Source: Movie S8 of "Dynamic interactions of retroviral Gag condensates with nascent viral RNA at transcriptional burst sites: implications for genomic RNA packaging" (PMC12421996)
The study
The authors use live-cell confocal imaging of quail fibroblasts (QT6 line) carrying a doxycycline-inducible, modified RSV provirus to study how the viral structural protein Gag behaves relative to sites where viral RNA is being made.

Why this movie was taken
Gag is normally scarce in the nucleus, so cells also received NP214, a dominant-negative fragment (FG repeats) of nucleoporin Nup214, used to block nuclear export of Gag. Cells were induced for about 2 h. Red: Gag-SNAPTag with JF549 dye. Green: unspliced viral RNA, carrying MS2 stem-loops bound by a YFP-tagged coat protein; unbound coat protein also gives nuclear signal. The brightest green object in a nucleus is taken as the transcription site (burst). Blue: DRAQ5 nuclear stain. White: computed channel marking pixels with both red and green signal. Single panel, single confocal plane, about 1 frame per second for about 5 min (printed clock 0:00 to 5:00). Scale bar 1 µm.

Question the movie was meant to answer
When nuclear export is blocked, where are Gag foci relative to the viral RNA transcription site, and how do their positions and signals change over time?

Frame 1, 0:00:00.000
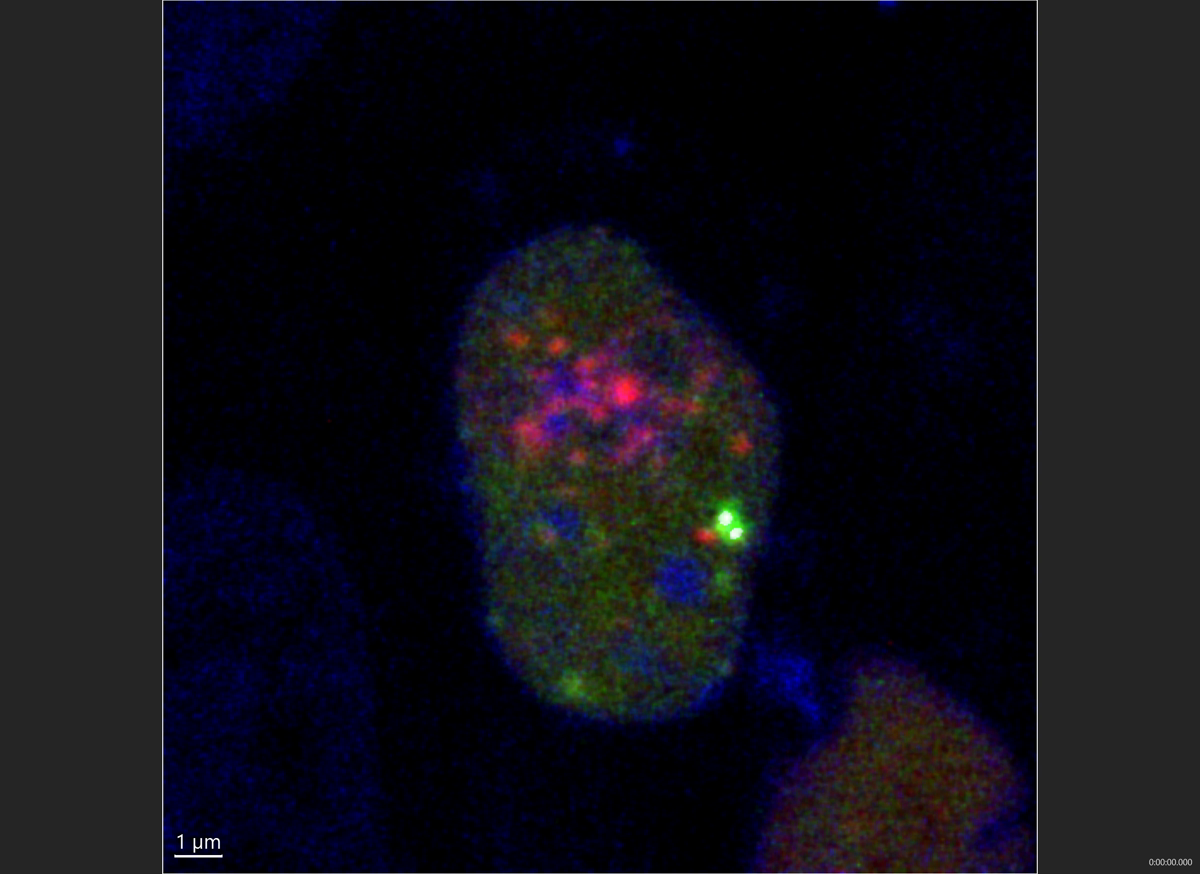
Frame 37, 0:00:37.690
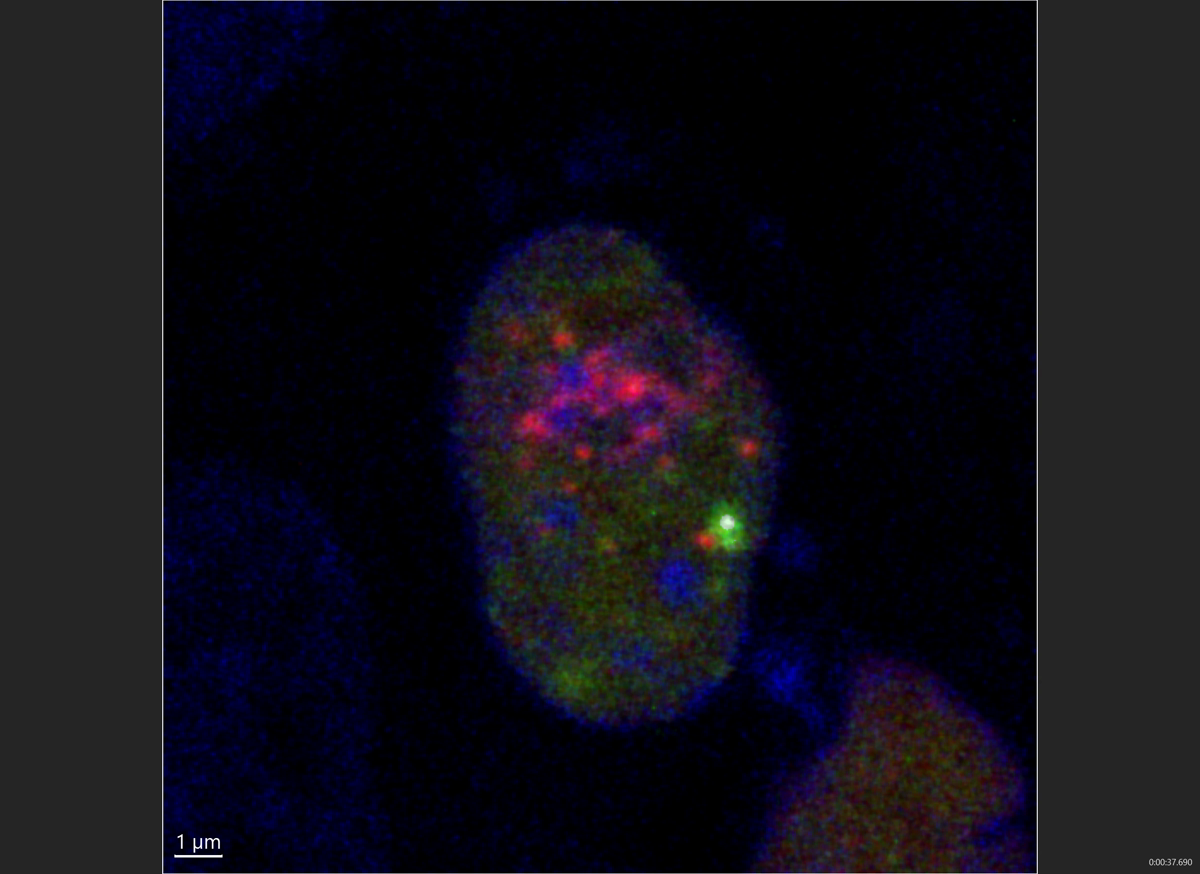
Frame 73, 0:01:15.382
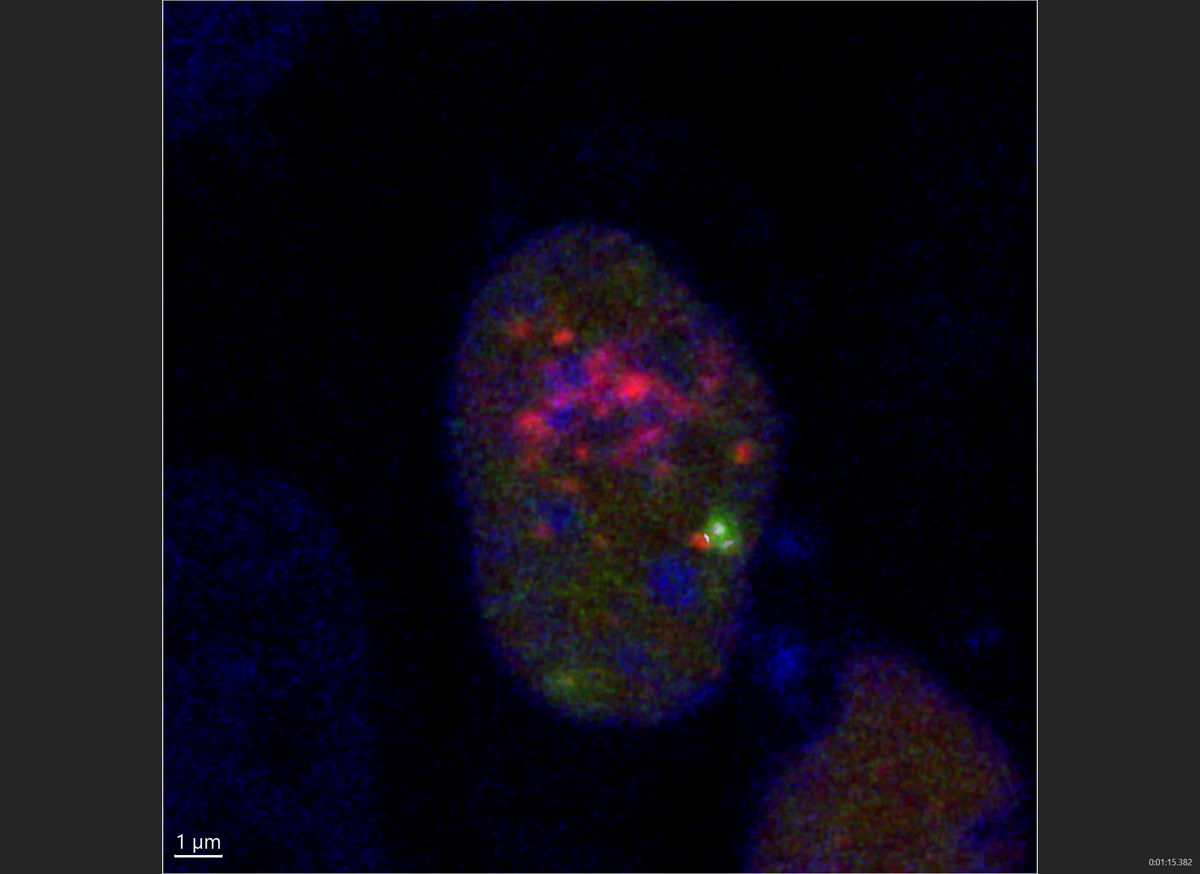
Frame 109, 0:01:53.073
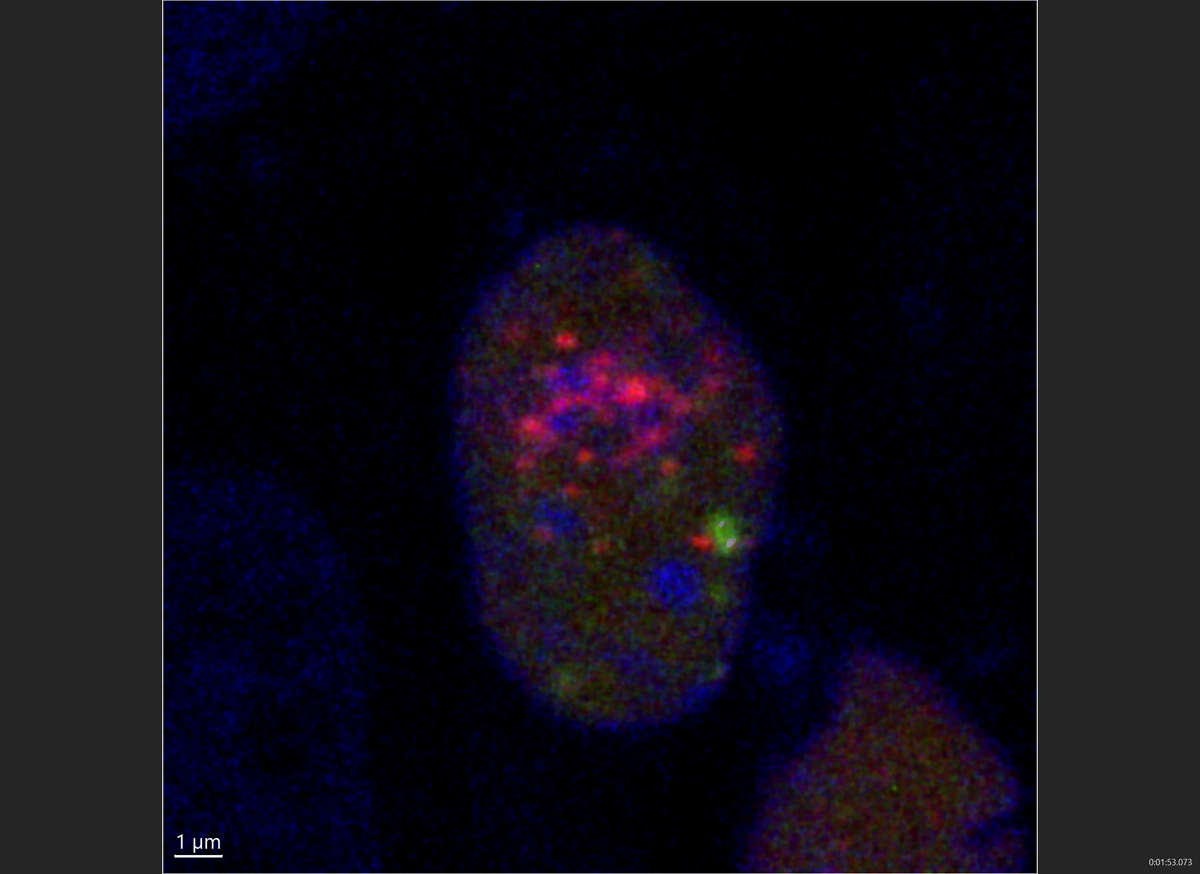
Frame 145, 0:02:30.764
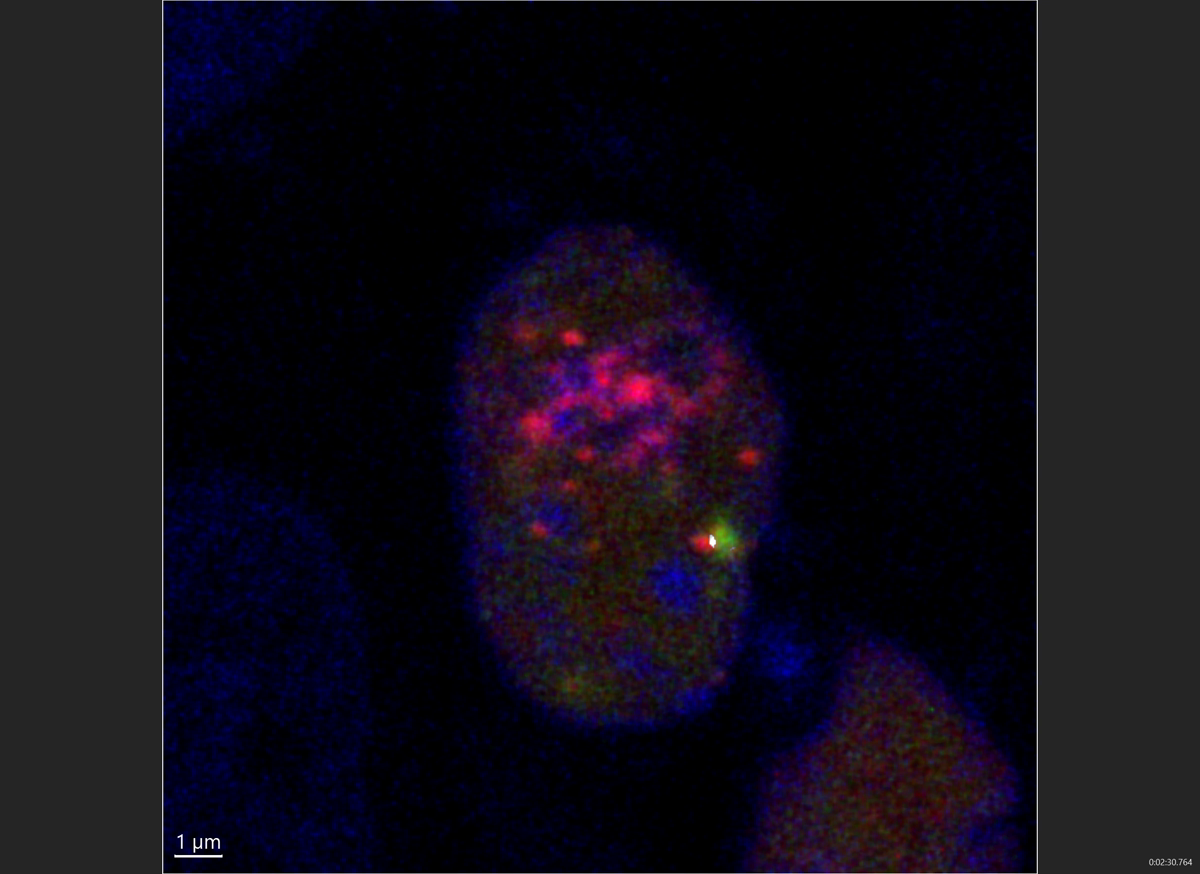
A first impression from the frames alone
A compact Gag focus stays docked about 0.4 µm from the viral RNA burst for five minutes without merging or leaving. Frames: the Gag focus keeps its side and spacing relative to the burst throughout and is carried with it during the later nuclear drift. The rims overlap but the bodies never fuse. Established: small free complexes cross this distance in about a second, so something confines the focus. Inference: Gag may sit in a neighbouring compartment such as a speckle edge or chromatin pocket, or be held by outgoing RNA, rather than simply coating nascent transcripts. Other Gag foci are equally immobile, so this one case does not prove tethering to RNA.

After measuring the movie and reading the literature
Gag focus stays beside viral RNA site
In one cell with nuclear export blocked, a clump of the viral protein Gag stayed about 0.4-0.5 µm from the site of viral RNA production for five minutes, as the authors already plotted, and the two were not held together more tightly than neighbouring Gag clumps are.

The tests that would settle the cause cannot be run here: there is no z-stack, speckle marker, RNA-binding-deficient Gag or transcription block. One needed test, comparison with equally close unrelated foci, could be run and came out against a special link.

In 1 of 1 cell with NP214, one compact Gag focus stays on the inner side of the viral RNA burst for five minutes and neither merges nor leaves. The spacing is not fixed: it falls from 0.50 to 0.37 µm, at all four thresholds tried. Nor is Gag only beside the burst; weaker red signal lies within it, and the authors number three foci. This weakens the idea of Gag in a neighbouring compartment instead of on nascent transcripts.

Is the focus held by the burst? I tracked 11 other Gag foci in the same nucleus. Of 30 pairs within 2 µm, 23 keep their relative position better than the docked pair; of 7 pairs within 1 µm, 6 do. The control pairs share foci, and the burst centroid is noisier than a Gag focus, so a weak tether could be missed. Some motion is shared: relative motion is smaller than the two separate motions added, but a Gag focus 2 µm away shares more. Local movement of the nucleus accounts for this most simply.

The pattern does not generalise: 0 of 3 opened movies repeat it in full. In S7, with the other export block, Gag comes into broad overlap with the burst around frames 55-70 and parts again. In S2, without fragments, Gag swings round the burst. S4 was only viewed. Export block therefore does not by itself fix Gag beside the burst.

My best account is general confinement of Gag foci in this cell, with one lying next to the burst, at about 65%. What confines them is unseen. The same laboratory reported obstructed diffusion of all 149 analysed Gag.L219A foci and partial overlap with SC35 and SF2, which makes a speckle edge possible. Bursts and Gag foci both favour the nuclear edge, which makes chance closeness more likely.

The observation is in the source paper. Figure 6D plots this focus as Gag 1, including its slow approach, and the text states that it stayed beyond 0.25 µm with overlapping edges, that movement was restricted, and that tethering may be the reason. The supplement adds only the movie caption. What is left as new is the unrelated-pair control, from one cell; it cautions against reading this movie as proof of a tether, and interest stays low.

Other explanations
(1) Specific tether to nascent RNA or the transcription site. For: five minutes side by side; the authors propose tethering through NP98/NP214. Against: no excess coupling and mobile Gag in S7. Needs RNA-binding-deficient Gag or transcription block: cannot be run here. About 20%. (2) Speckle-edge docking. For: Gag.L219A partly co-localises with SC35 and SF2, about 70%. Against: no speckle marker here. Compatible with the best explanation; untested. (3) Projection in depth: a single confocal plane cannot exclude it; both bodies stay in focus, weak evidence against. (4) Artefact: channel offset was not measured; a fixed offset could shift the distance but not explain its change. Green at the burst fades from 195 to 67, so altered burst shape may cause part of the apparent approach. Overlay pixels were masked, and thresholds agree.

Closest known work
PMC12421996 (source; opened by passages): same movie, pair and distance curve; it lacks, in what I read, the unrelated-pair control. PMC4562304 (opened by passages), nearest independent paper: Gag.L219A nuclear foci are 'tethered', alpha 0.46, partly with SC35/SF2; it uses mutant Gag and, in those passages, no RNA burst. PMC7157774 (opened by passages): Gag and viral RNA co-localise and move together; 82% of unspliced RNA foci co-localise with Gag.L219A; no long immobile pair in those passages. PMC7696413 (HIV-1; search result only). What is left as new: only the pair control in one cell.

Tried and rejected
My first version counted S7 as a repeat; closer frames show Gag overlapping the burst, so that was withdrawn. Alignment on control foci did not separate a specific link from local deformation. Focus B was dropped from a check because it dimmed. In a check overlay masking and a dim early Gag focus make the S2 and S7 tracks approximate: S2 blocks of direction disagree with the frames by eye, so I rest on the frames there. First zoom cut off the burst, redone.

